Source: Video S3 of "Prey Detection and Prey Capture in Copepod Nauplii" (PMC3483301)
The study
The authors use high-speed video to describe how nauplii (larvae) of three marine copepods, Acartia tonsa, Oithona davisae and Temora longicornis, detect, capture and handle motile single-celled prey. They track the body, the appendage tips (antennules, antennae, mandibles) and the prey frame by frame.

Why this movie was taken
It is the example for T. longicornis, a species whose nauplii produce a feeding current (capture 5 of 10 recorded). A free-swimming, untreated nauplius from a laboratory culture is filmed in filtered seawater with dense prey; by the paper's numbering the prey here is the cryptophyte alga Rhodomonas salina (about 7 µm). Single panel, back-lit with a halogen bulb, so objects look dark on a pale field; no stain or marker. Recorded at 2200 frames per second (0.45 ms per camera frame), shown slowed 1:90. No clock or scale bar is visible; the nauplius stage, and whether every camera frame is kept, are not stated. The pink band at the bottom is not explained.

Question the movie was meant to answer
How does the nauplius respond to a prey cell, at what distance, and how do its body and appendages move before, during and after capture?

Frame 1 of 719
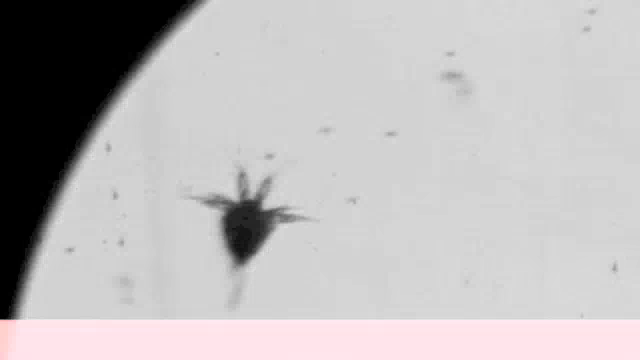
A *Temora longicornis* nauplius, a copepod larva with an unsegmented body, is foraging among motile algae, probably *Rhodomonas*. It has only three pairs of limbs for both swimming and feeding: the antennules in front, then the two-branched antennae and the mandibles, all worked by striated muscle and fringed with setae. In this species, rhythmic beating of the antennae and mandibles is known to draw a feeding current past the body. At this tiny scale water is viscous, so a limb reaching for a cell tends to push it away along with the water. The nauplius must therefore sense the cell, by touch, flow disturbance or chemical cues, and redirect its limb strokes to bring it to the mouth. The movie tests how close a cell must come and how the limbs then change their beat.

The nauplius is now extended: the antennules point forward, and the antennae and mandibles, overlapping in silhouette, are spread to both sides. This fits one phase of a beat or a pause, which a single frame cannot separate. Several probable algal cells lie around it, one just ahead of the antennules, but none is visibly held. The dense midbody may include a filled gut, and the pale rod behind could be caudal setae or a faecal pellet.

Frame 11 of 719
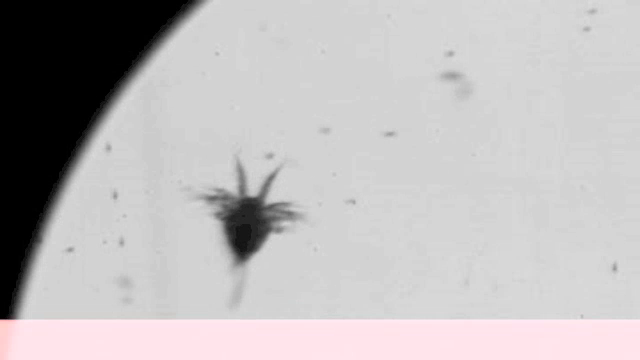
The nauplius is moving its limbs, which settles the earlier question of beat or pause. Within about 4.5 ms, if every camera frame is kept, the antennae finish a backward sweep and start forward again, while the mandibles swing out behind them and each side opens into a fan of branches and setae. In this view the mandibles therefore follow the antennae rather than lead them. In fast-swimming copepod nauplii power strokes run as a sequence along the limbs, but slowly cruising crustacean nauplii do not share one pattern (PMC7671147). Spread setae act almost like a paddle in viscous water, because little water leaks between them.

The antennules also look longer and thinner, with their tips now level with the nearest probable alga. They may be swinging into the plane of view. That cell has not visibly moved and no contact is visible, so this is probably the routine feeding beat rather than a response to prey. The body advances by about 4% of its trunk length, mostly while the antennae are still sweeping back, so the stroke gives a little thrust.

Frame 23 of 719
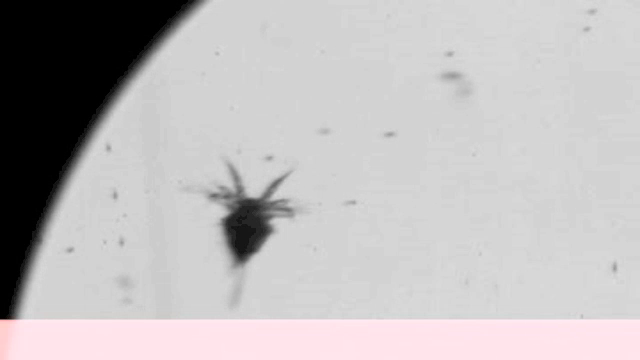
The nauplius is moving its limb pairs out of step. The hind branches, probably the mandibles, slide backward and draw in to short stubs and then an angular corner on each flank over about 5.4 ms, if every camera frame is kept. Meanwhile the antennae swing slowly forward with their branches well separated. The two pairs thus move in opposite directions in this view, with the mandibles trailing the antennae in the cycle. They may be folding against the body or sweeping toward its underside, which would foreshorten them here.

The antennules splay steadily apart, their tips now behind the level of the alga ahead. That is probably muscle-driven swinging at their bases, because pitching alone would hardly widen the angle between them.

The front of the body slips back very slightly, as expected while the antennae recover forward through viscous water. The alga shifts at most slightly toward the animal, too little to separate a feeding current from the cell's own swimming. Without contact or an abrupt change of beat, nothing yet shows that the nauplius has detected it.

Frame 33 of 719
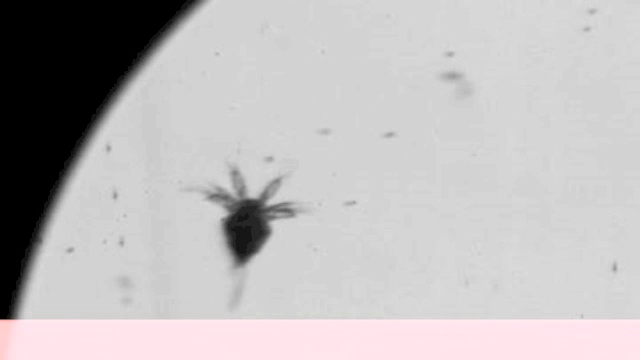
The nauplius is changing the posture of its antennules while the mandibles finish drawing in. Over about 4.5 ms, if every camera frame is kept, both antennules go from narrow, dark blades to shorter, broader ovals with pale centres. Their splay stops and reverses slightly. Each flattened antennule is probably twisting about its long axis to turn its broad face to the viewer, while its tip tilts out of the plane. Defocus from that tilt could add to the broadening. Such a twist would alter drag on the limb, but its role in the beat is unclear here.

The antennae stay spread, their setae showing as longer, finer fans. The corner on each flank shrinks to a blunt angle, as expected if the mandibles are now mostly held against or beneath the body.

The body barely moves, and the alga ahead shifts toward it no more than marginally. The gradual, two-sided change still suggests routine beating, with no sign of prey detection.

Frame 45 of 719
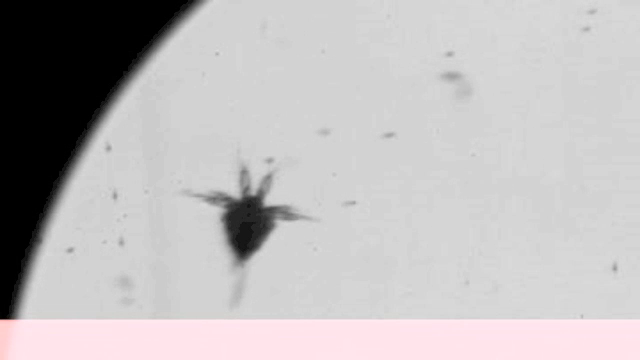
The nauplius is making the backward power stroke of its antennae as the antennules return forward. Over about 5.4 ms, if every camera frame is kept, both antennae sweep gradually toward the tail. Their branches close into narrower bundles with long trailing setae, perhaps as the branches overlap in this view. The body moves forward by about 4% of its trunk length, head and tail together, which fits thrust better than a pitch. The front of the trunk broadens, perhaps because the body is tilting or the mandible bases are showing again at the flanks.

The antennules swing together until almost parallel, undoing the earlier splay, while they begin to narrow again. They thus move forward as the antennae move back. Feeding barnacle nauplii also beat their limbs partly in antiphase, which limits travel and helps direct a feeding current (PMC7671147).

The alga ahead shifts slightly toward the animal, so a weak feeding current is possible, but its own swimming is not excluded. It now lies just beyond one antennule's tip, near that limb's faint setae. Touch cannot be resolved, and the smooth, two-sided movement gives no clear sign of detection.

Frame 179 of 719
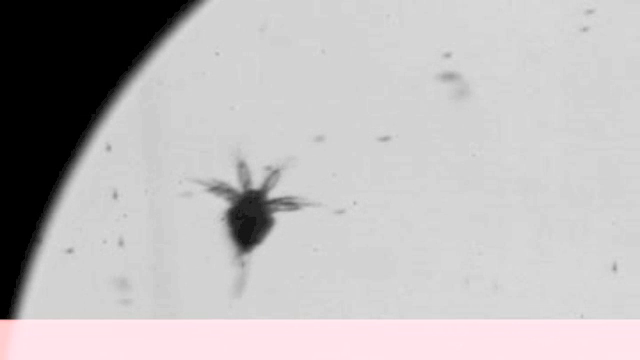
The nauplius is swimming slowly forward and drawing nearby algae toward itself with a repeating limb beat. One full cycle lasts about 21 ms, or roughly 47 beats per second if every camera frame is kept, so about three have passed. Cells ahead and beside the animal have drifted backward by a few percent of a trunk length per beat, those to the side also moving inward, while the few distant cells that can be told from fixed specks hardly move. Their coordinated drift now favours a feeding current over individual swimming. Compared at matching limb phases, the nauplius advances by about 5% of its trunk length in each beat, steadily. It surges during the antennal power stroke and slips part of the way back during recovery. Prey therefore approach both because water is pulled in and because the animal moves up to them.

The tracked alga now lies beside one antennule's tip, among its faint setae. That antennule swung across it in projection and back without visibly dragging it along; limb and cell may be at different depths, or their contact too slight to displace it. Because the antennae, mandibles and antennules keep the same sequence, the nauplius still shows no clear response to the cell.

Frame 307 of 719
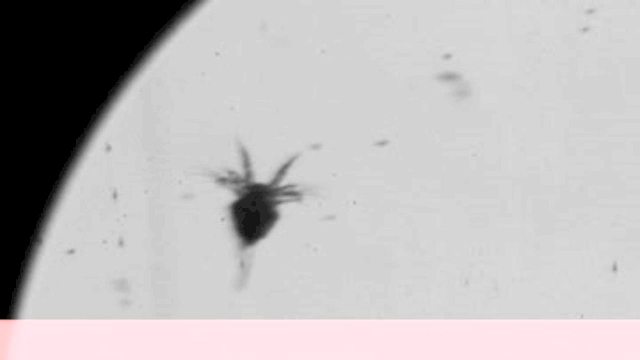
The nauplius is still running its feeding current at almost the same pace, about 21-22 ms per beat over nearly three more cycles, if every camera frame is kept. The flow brings prey within reach: the alga at its flank moves backward and inward by nearly a fifth of a trunk length, while a cell farther ahead moves less than half as far and distant ones scarcely at all. That fall-off with distance fits water drawn by the limbs. Compared at matching limb phases, the body keeps advancing at about 5% of its trunk length per beat.

The tracked alga has come to lie at the middle of the antennule. In most beats the limb swept across it and left it nearly in place. In the latest beat the cell instead went from the inner to the outer edge of the antennule and shifted outward with it, by about a sixth of a trunk length in some 8 ms, far faster than its earlier drift. The antennule or its setae are probably pushing or dragging it, so contact is now likely, though depth is unresolved. It then merges with the limb's outline. The limbs still keep their order, so no capture response is visible yet.

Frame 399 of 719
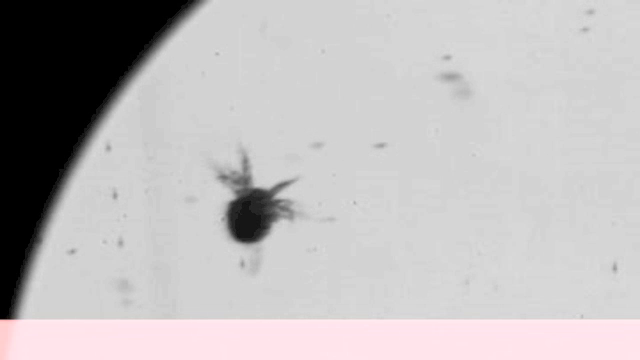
The nauplius has abruptly turned and is probably trying to capture the alga at its antennule. Within about 7 ms, if every camera frame is kept, the hind body goes from pointed to rounded and the pale rear appendage swings over, foreshortens and vanishes, later reappearing short on the other side. The body has pitched, probably with some roll. At the same time the antennule nearest the alga sweeps far back and curls toward the neighbouring antenna.

The limbs then beat faster, about every 14-15 ms instead of 21 ms, and that antennule makes unusually wide swings. A small dark cell, probably the tracked alga, shows twice in the gap between this antennule and the antenna, roughly 15 and 32 ms after the turn began. It sits well behind the point where the alga was last seen, so the cell has been shifted tailward between the limbs. It then merges with the antenna and cannot be seen in this frame.

The nearest cell ahead stops drifting toward the animal and creeps slightly away, and the flank cell nearly halts, so the feeding current has weakened or been redirected. Touch by the antennule would explain the turn, but the sensory cue and the mouth are not visible.

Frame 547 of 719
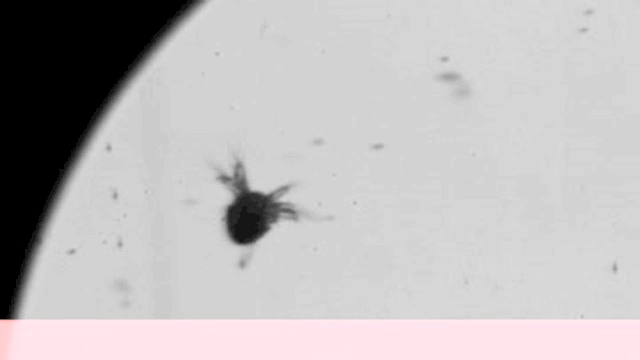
The nauplius is sustaining its turned posture while the limbs keep beating fast, about every 15-16 ms if every camera frame is kept, against 21 ms before the turn. Having lasted more than four cycles in this interval, the change is more than a brief flinch. It fits handling of prey, or continued steering, at a raised limb rhythm.

In each beat, the antenna beside the forward-pointing antennule contracts to a compact dark knob, then reopens. The knob recurs once per beat, so it is probably the limb folding or seen end-on rather than a held cell. The opposite limb fan also cycles, its hind branches emerging once per beat. The other antennule swings widely for the first two or three beats, then stays splayed with a much smaller swing, and mainly broadens and narrows, probably by twisting.

The trunk turns slightly further, bringing its pale rear appendage back toward the body axis. The flank cell barely moves and the nearest cell ahead creeps slowly forward, away from the animal, so the earlier inward current has not resumed. No free cell is seen leaving the limbs, but none can be seen reaching the mouth, so ingestion, rejection out of the plane and simple turning all remain possible.

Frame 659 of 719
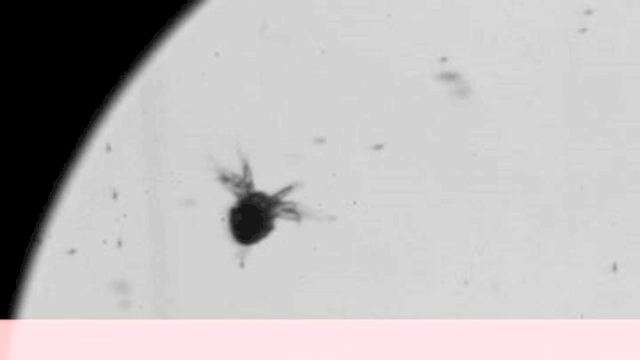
The nauplius is holding its turned posture while its limb rhythm slows, to about 18-20 ms per beat if every camera frame is kept. The fast beating that followed the turn is thus relaxing while the changed orientation persists. One possibility is that a bout of prey handling is ending. At matching limb phases one beat apart, the body and limbs are almost unchanged.

The two sides remain coordinated. In mid-cycle, hind branches, probably the mandibles, fan out behind the antennae on both flanks at about the same time, then draw in within about 7 ms. A shared central rhythm, seen in a tilted body, could explain part of the asymmetry without different motor commands to each side.

The trunk has shifted only slightly. The nearby cells hardly move, the closest one ahead still creeping slowly outward and forward, so the visible inward current remains weak, although flow toward or away from the viewer would be missed. No prey transfer to the mouth or rejection is visible.

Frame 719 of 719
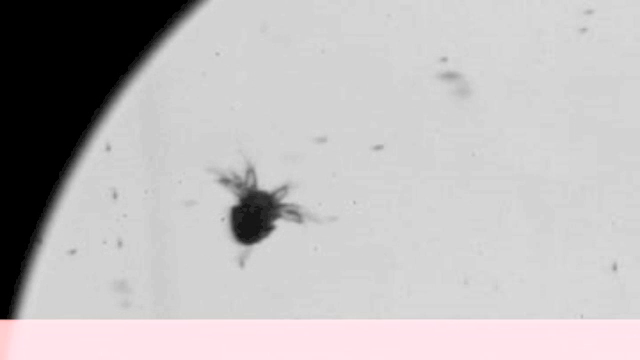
The nauplius ends the movie beating in its turned posture, with its limbs in the order seen in the original feeding beat. The mandibles fan out on both flanks, the antennules lengthen and narrow, the mandibles draw in, and both antennules then broaden into ovals with pale centres. The cycle now takes about 21-24 ms if every camera frame is kept, so the rhythm has returned to roughly its rate before the turn. The faster beat was therefore a passing episode, whereas the change of orientation lasts.

The limbs are roughly mirrored about a turned head axis, so the uneven look of the two sides probably owes more to body rotation or pitch than to lasting one-sided limb steering.

The trunk barely moves, and nearby algae stay almost still, so the visible inward current has not resumed even at the original beat rate. Flow may now run partly along the viewing axis. The timing makes a response to prey at the antennule likely, but transfer to the mouth and ingestion are never resolved in this silhouette.

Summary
The nauplius swims slowly and pumps water with three limb pairs, bringing prey to its setae. If every camera frame is kept, the movie lasts about 0.33 s. For the first 140 ms (frames 1–309) the limbs beat every 21 ms or so. The body advanced about 5% of its trunk length per beat, nearly a third of a length in all, surging as the antennae swept back. In this view the mandibles and antennules moved largely opposite to the antennae. Nearby algae drifted backward and inward, while distant ones hardly moved. One alga went from ahead of the antennules to the middle of one of them, and in the last beat before the turn it shifted rapidly outward with that limb (frames 279–305). The nauplius then turned within about 7 ms (frames 309–325), the hind body rounding and the pale rear appendage vanishing from view. The nearest antennule swept back, and a cell, probably the same one, appeared twice between it and the antenna (frames 341–345 and 377–381) before merging with the antenna. Beating sped up to about 14–16 ms per cycle, then slowed to its original rate by the end, while the body stayed turned and nearby algae nearly stopped. The spot beneath the rear appendage is fixed throughout, so it is probably debris.

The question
The movie answers much of this. The nauplius did not visibly respond while the alga lay ahead of it, or during several sweeps of the antennule across it. It turned only when the cell overlapped the middle of an antennule and had begun to move with it, so the response came at contact or near-contact range in projection. One view cannot show true distance, and there is no scale. Before capture the beat was steady. During it, the body pitched abruptly, the antennule swept the cell's side backward, and the beat quickened by about 40%. Afterward the original order and rate returned about a turned axis. The cell's reappearance between antennule and antenna supports an attempted capture, although its identity is inferred from position. Transfer to the mouth and ingestion are not visible.

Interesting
First, the beat sped up right after the turn and relaxed over the next 150 ms or so (frames 327–691). The nauplius probably raises its limb rhythm while handling prey. I am confident of the change in rate, which shows in several limbs, but less so of its purpose. Recording turns with and without prey would test it.

Second, the inward drift of nearby algae stopped after the turn, and the nearest cell ahead crept slowly away, even after the original beat rate returned (frames 325–719). Posture may redirect the current, perhaps preventing loss of a cell being handled. I am fairly confident of the change in the plane of view, but not of its cause, because flow could now run along the viewing axis and cells can swim. Two-camera particle tracking would test this.

Third, the antennule swept over the alga for several beats without a response, and the turn came only after the cell moved with the limb (frames 97–309). Detection may require firm contact with particular setae, or the two may first have lain at different depths. My confidence is low. Touching single setae with inert beads and with algae would separate mechanical from chemical cues.

